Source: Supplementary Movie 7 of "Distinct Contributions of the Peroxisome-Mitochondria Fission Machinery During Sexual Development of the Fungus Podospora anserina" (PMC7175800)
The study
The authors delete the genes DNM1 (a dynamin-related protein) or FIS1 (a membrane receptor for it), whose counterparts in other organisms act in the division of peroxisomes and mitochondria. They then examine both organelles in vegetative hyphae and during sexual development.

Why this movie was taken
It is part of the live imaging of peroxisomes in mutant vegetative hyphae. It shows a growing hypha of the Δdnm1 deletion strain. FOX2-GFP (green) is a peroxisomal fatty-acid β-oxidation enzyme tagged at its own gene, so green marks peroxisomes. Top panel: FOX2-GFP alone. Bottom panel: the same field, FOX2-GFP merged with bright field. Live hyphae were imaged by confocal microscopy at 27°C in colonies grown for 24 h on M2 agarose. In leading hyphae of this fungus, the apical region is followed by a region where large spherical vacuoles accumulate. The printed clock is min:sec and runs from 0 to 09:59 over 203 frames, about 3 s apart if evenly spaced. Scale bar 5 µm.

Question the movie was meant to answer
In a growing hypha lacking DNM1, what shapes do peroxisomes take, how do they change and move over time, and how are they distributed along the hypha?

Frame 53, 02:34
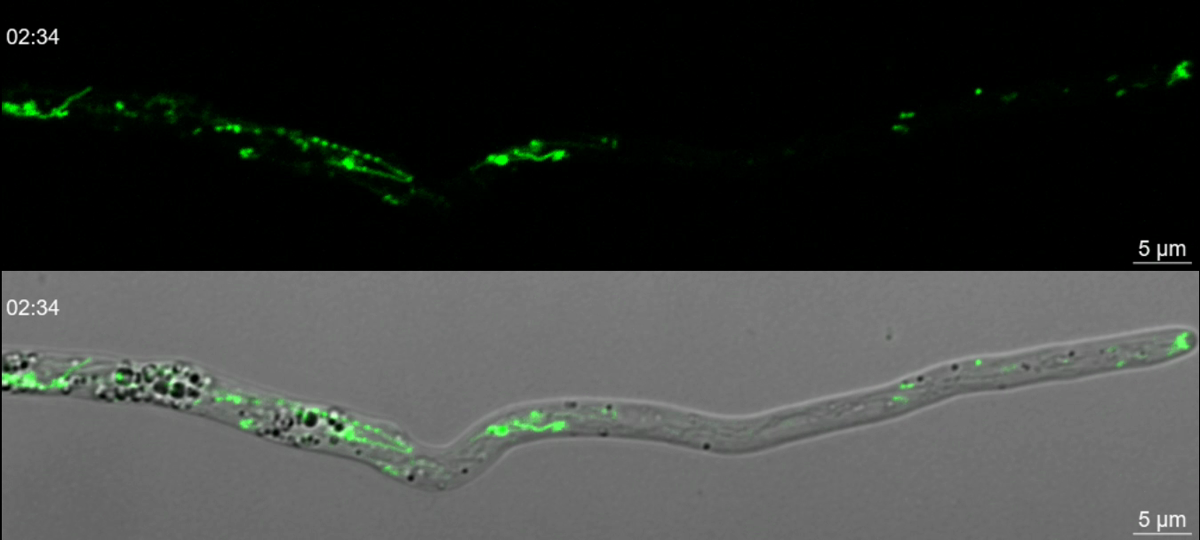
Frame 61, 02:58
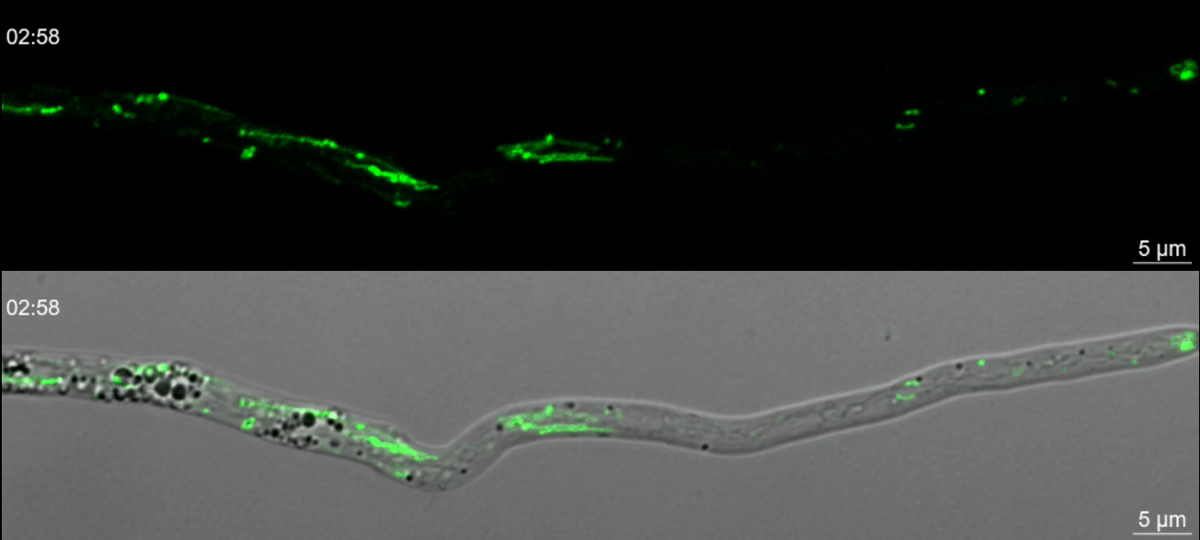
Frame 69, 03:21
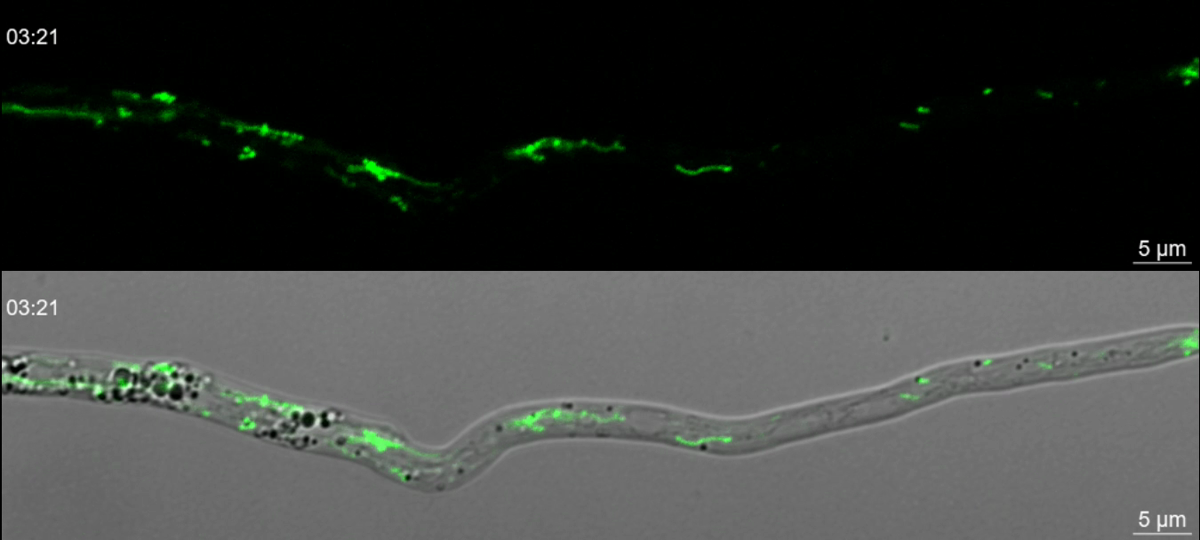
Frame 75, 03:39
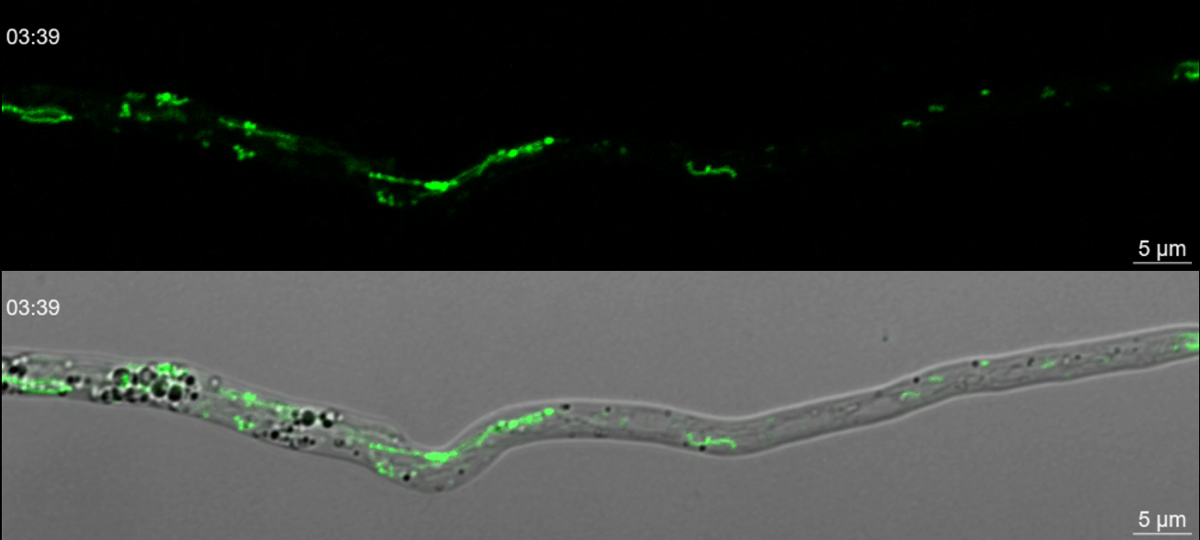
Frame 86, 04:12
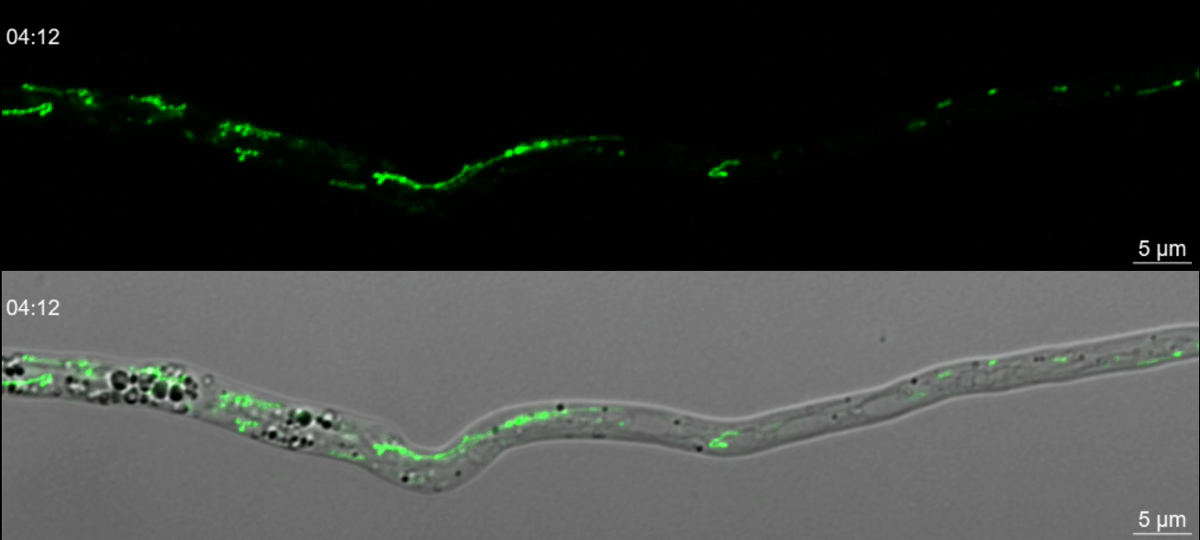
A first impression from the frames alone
Forward excursions of long peroxisomes repeatedly stop at about the same place, near the second hyphal bend. Seen: the forward tubule at 02:16, the exported segment at 03:06-04:35, and the late long tubule at 09:23-09:59 all reach roughly the second bend and then stall, curl or withdraw. The exported segment folds into a hook, hairpin and V there instead of passing. No long peroxisome from behind is clearly seen beyond this zone, although small ones move freely nearer the tip. The notes call the stretch empty but do not name a fixed limit. Inference: this may be a positional boundary, such as a change in microtubule polarity or overlap, the end of a track, an obstacle such as a nucleus, or a curvature effect, rather than only a lack of small units. Against this, it is one hypha with few excursions, so the coincidence could be chance.

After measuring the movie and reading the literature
Long peroxisomes do not stop at one bend
In one fungal thread lacking a membrane-cutting protein, one long peroxisome stalled and curled for about a minute and a half at a bend, but another later lay straight across it and other forward runs ended elsewhere, so the movie does not show a fixed stopping line.

The tests that would settle the cause, labelled microtubules or nuclei and a second Δdnm1 movie, are not available. What follows is one hypha.

Without DNM1, peroxisomes form long tubules gathered in a cluster, from which threads run forward and pull back. The first reader named three forward runs said to stop at the second bend. Only one of the three does.

That stall is real. In frame 63 a long piece lies ahead of the cluster, and from frame 64 its front is at the bend. For 33 frames, about 95 s, the front hardly advances while the rear moves up; it folds into a hook, hairpin and V, then withdraws. The image is stable, with no repeated frames.

The other two differ. The run at 02:16 ends 4-5 µm short. The late tubule lies straight across the bend, beyond 747 px in 8 frames and up to about 4.6 µm past the apex. Counting every forward run, 15 peaks cover 16.6 µm: ten short of the bend, one at it, four beyond. Those four come from only two objects, one of them the stalled piece itself. The sharper first bend is spanned in 94 of 203 frames, so bending alone is a poor explanation, though crowding may inflate that count.

Some measurements favour the reader. The front lies at 730-739 px in 26 frames, 24 of them from the single stalled piece. The late tubule also draws back to the bend in three frames. No long peroxisome lies wholly beyond the zone except near the tip. In Movie 8 one Δfis1 cluster keeps a steady front. A first-pass forward trend in endpoints did not survive thinning and is withdrawn.

The authors already describe sparse front segments preceded by clusters, and suggest obstruction by vacuoles, branch points or crowding. Figure 2 and Supplementary Figures 4-6 show tubules and clusters, and no bend effect. Neither Δfis1 movie showed a clear matching stall, a weak test; the wild type has no long peroxisomes.

Best reading: variable extension and retraction, distant runs being rare, plus one stalled piece. Anchoring and loss of traction are untested. Pale ovals beside the piece might be nuclei acting as a passing obstacle. A leaky or more distant limit is not excluded, but too few runs reach that far to test it.

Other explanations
(1) Fixed positional boundary (microtubule polarity or track end). For: the 95 s stall, few long objects ahead. Against: a front up to about 4.6 µm past the bend in 1 tubule, endpoints spread over 16.6 µm. A leaky boundary, or one further ahead (x about 790-840), is not excluded. About 10%.
(2) Transient local obstacle such as a nucleus. Smooth pale ovals lie behind and ahead of the segment in frames 73-97; unlabelled, so untested. Fits one stall. About 10%.
(3) Curvature. Against: the sharper first bend is spanned in 94 of 203 frames and the second is crossed by one tubule. About 2%.
(4) Out-of-focus loss. Bright field stays sharp, but the 750-850 px zone is dim and the Methods do not say whether time-lapse was single-plane. About 3%.

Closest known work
Nearest opened: PMC7175800 (source). Same: sparse front, clusters behind, proposed obstruction of elongated peroxisomes. Left as new: only one 95 s stall-and-curl in one hypha, an anecdote.
PMC4895713 (opened): Ustilago maydis peroxisomes positioned by random motion, rare directed transport and polar drift; normal peroxisomes, no stop line.
PMC10746283 (opened): Aspergillus nidulans ΔdnmA has fewer, larger or tubular, constricted peroxisomes; the passages read do not cover motility.
PMC5176036 and PMC9882315 (abstracts only): peroxisomes or Woronin bodies carried by early endosomes.
Searches found nothing on a bend-located limit, within titles and abstracts only.

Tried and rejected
Fixed barrier at the bend: not supported. Forward trend of endpoints: reported at first, withdrawn after thinning. Limit travelling with the tip: speeds do not match. Curvature: not supported. Drift and repeated frames: none. Thresholds 20, 30 and 40 give the same farthest peaks. Tip tracking is valid only to about frame 36, before the tip reaches the edge of the analysed strip. Movie 8 and 4 fronts: rough x-projection, single-frame jumps unreliable. The peak finder does not register dwells, so the stall was measured separately.

